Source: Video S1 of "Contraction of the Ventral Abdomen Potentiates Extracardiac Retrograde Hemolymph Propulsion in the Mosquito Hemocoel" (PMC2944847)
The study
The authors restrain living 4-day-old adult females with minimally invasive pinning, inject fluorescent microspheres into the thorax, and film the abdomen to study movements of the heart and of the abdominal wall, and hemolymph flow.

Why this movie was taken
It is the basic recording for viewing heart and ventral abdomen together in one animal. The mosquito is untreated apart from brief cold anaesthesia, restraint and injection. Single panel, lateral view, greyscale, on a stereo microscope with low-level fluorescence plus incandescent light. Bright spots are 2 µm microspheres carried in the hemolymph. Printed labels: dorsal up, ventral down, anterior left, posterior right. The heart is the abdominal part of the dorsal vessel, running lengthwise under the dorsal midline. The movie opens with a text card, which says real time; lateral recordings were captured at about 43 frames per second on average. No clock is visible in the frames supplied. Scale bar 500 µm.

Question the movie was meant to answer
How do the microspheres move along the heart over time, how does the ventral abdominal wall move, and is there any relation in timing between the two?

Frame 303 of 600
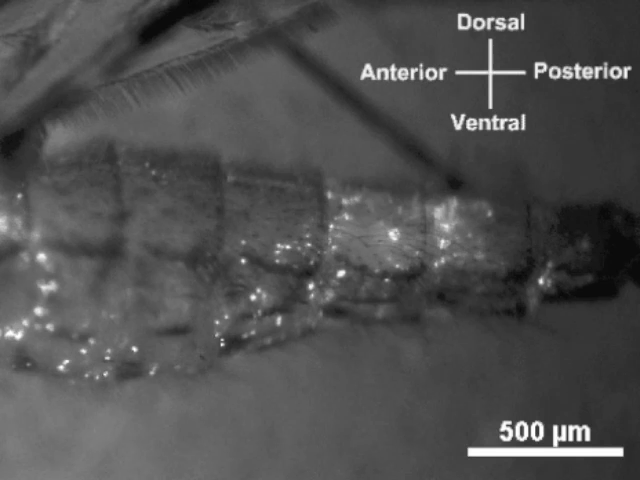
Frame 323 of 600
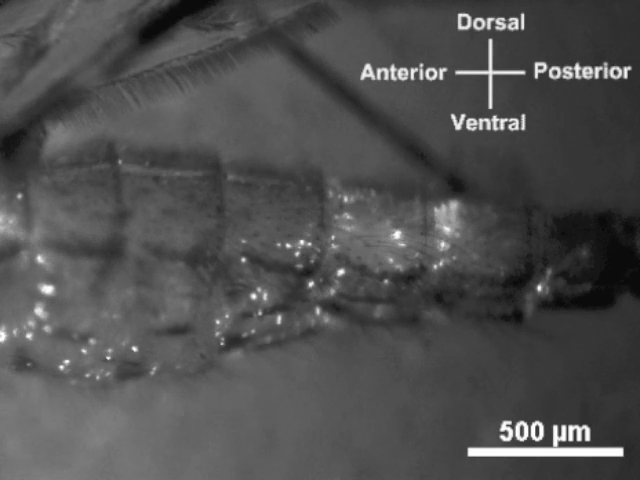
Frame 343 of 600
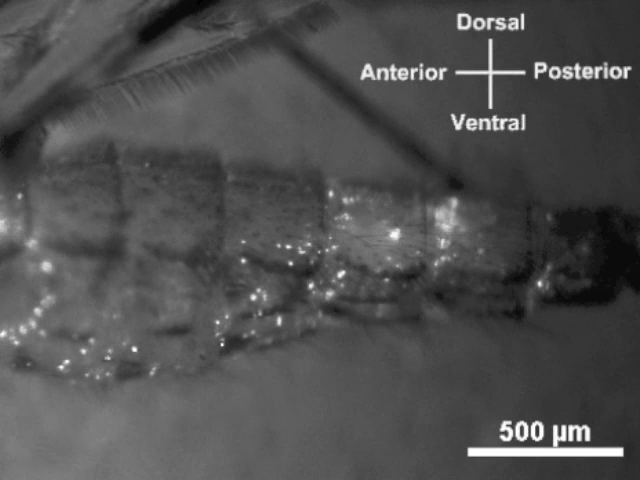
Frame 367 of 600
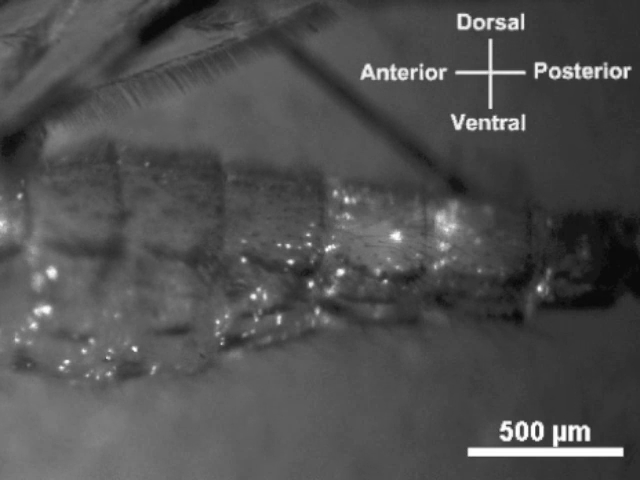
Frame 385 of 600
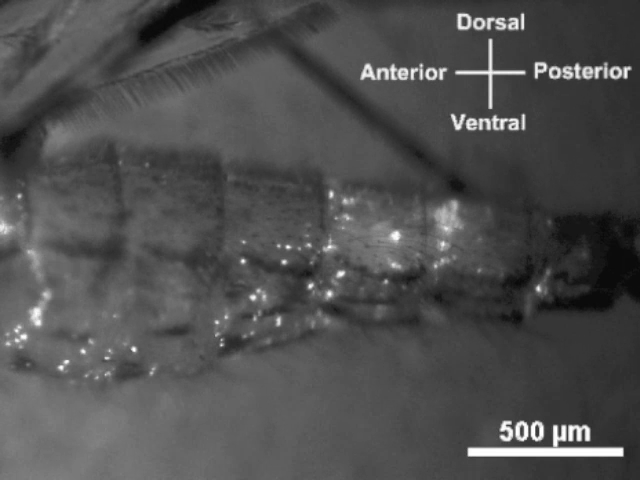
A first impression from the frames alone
Flow outside the heart restarts before the first visible wall stroke. Seen: flank spheres start slipping forward near 312, before the dip detected at about 319, and loosen near 545, before the dip that peaks at 562. The order is the same in both restarts. If the strokes were the only drive, flow should follow them. Headward heartbeat alone had run for about four to five beats with at most slow creep. Inference: an unseen actuator acts first, such as gut or crop movement, contraction of anterior ventral wall too small to change the outline, or a slow rise in tone. A stroke that begins anteriorly and spreads tailward could also produce the lead, but 5-10 frames is long against the roughly one-frame lag between anterior wall and tip.

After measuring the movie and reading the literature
Belly stroke starts at front as blood moves
In this one mosquito, beads in the front of the abdomen speed up about a fifth of a second before the obvious mid-belly squeeze, but the belly wall further forward squeezes at nearly the same moment as the beads in all 13 strokes, as expected if each squeeze travels from front to tail, which the authors already reported.

Do the beads in the front flank move before the body wall does? They move before the conspicuous mid-belly stroke, but not before the wall as a whole by any margin this file can resolve.

What came out against me first: the proposed refutation, wall movement at or before bead movement in both restarts, is not strictly met. In restart 1 the beads cross threshold at 313 and the front wall at 315; in restart 2 the values are 552 and 552-553. With every third frame a duplicate, this is a tie to within one or two frames, so order cannot be claimed either way.

The beads creep while the heart alone beats forward, then step up from 0.3 to 1.6 px per unique frame at 313; in restart 2 they slip slowly from about 546 and run from about 552. The mid-belly wall starts at 318 and 556. The lead over it is thus 5 and 4 frames in 2 of 2 restarts, less than first stated, because 562 is a stroke peak.

The lead is not a restart event. Flow precedes the mid wall in 13 of 13 strokes, by a mean of 5.7 frames. The ventral wall at the left edge of the picture also precedes the mid wall in 13 of 13, by 5-8 frames, using peaks found without a preset search window and after normalising out bead glow. Flow against this front wall is earlier in 6, tied in 4 and later in 3. In Video S2 the wall moves first in its one restart; S3 was not timed.

The simplest reading is a stroke that sweeps from front to tail, with flow beginning as its front part contracts. The authors already state that every contraction starts at the thoraco-abdominal junction and runs tailward. Their plot of this movie samples only the posterior wall, and no opened figure compares flow with wall onset. Only that phase measurement, in one animal, is left as new. The nearest other paper opened shows tailward abdominal waves in a beetle.

Seen: the timing. Untested: that the wall drives the beads, and what happens left of the picture. Heartbeat alone fits poorly, because earlier forward beats gave no step, and the tone rise is too gradual. A hidden gut or diaphragm actuator is not excluded but nothing requires it. The slip at 546-551 and the forward-ventral bead direction remain unexplained.

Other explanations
1. Heartbeat alone triggers the step (about 5%). For: forward beats run from about 277 and 525-537, with slow creep in 286-312 and 530-545; a beat falls near 313 and 546. Against: beats near 290, 298 and 305 gave no step. Contribution to the slow creep is plausible, untested.

2. Slow rise in body tone (about 5%). For: tail segments drift dorsally 1-3 px and front patches shift tailward about 0.5 px from about 285 and 525. Against: spread over about 30 frames, while flow steps within 1-2.

3. Gut, crop or ventral diaphragm moving first (about 5%). For: unlabelled, so not excluded; 546-551 slip and the 2-frame gap leave room. Against: flow and front wall are on average simultaneous in 13 strokes.

4. Front-wall signal is glow from beads (about 3%). Against: correlation with glow -0.15 to 0.21, and normalising each frame leaves 13 of 13 unchanged. One bead-centroid measure had opposite sign and is judged background-biased.

5. Duplicate frames or drift (about 2%). Against: label moves under 0.1 px and the pattern repeats in 13 strokes.

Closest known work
Nearest: PMC2944847 (source, opened). Same: front-to-tail ventral wave, faster flow during strokes, same movie. Left as new: only the measured phase, flow rising with the front wall and about 6 frames before the mid wall in 13 of 13 strokes of one animal.

PMC6465363 (passages opened): beetle; tailward abdominal wave (9.7 mm/s) and separate compression of the first 2-3 segments. Differs: pressure, not flow.

PMC6121077 (passages opened): mosquito heart entry and exit openings; no stroke timing in the passages read.

Other hits read as abstracts only; none mentions this lead.

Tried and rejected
My earlier peak lead searched only 1-12 frames before each mid-wall peak, which forces a positive lead; replaced by window-free peaks. For flow, window-free peaks fall 4-5 frames before the mid-wall peak in 11 of 13 strokes and at 9 in two, one of these two having another at 2. Patches at x 50-160 moved too little vertically; outline at x 1-8 and 180-205 failed, and x 8-15 failed after about 470. Bead centroids were snapped to pixels in part. S3 flow timing was not achieved. Tests that cannot be run here: labelling gut and muscle, and seeing segments left of the frame.

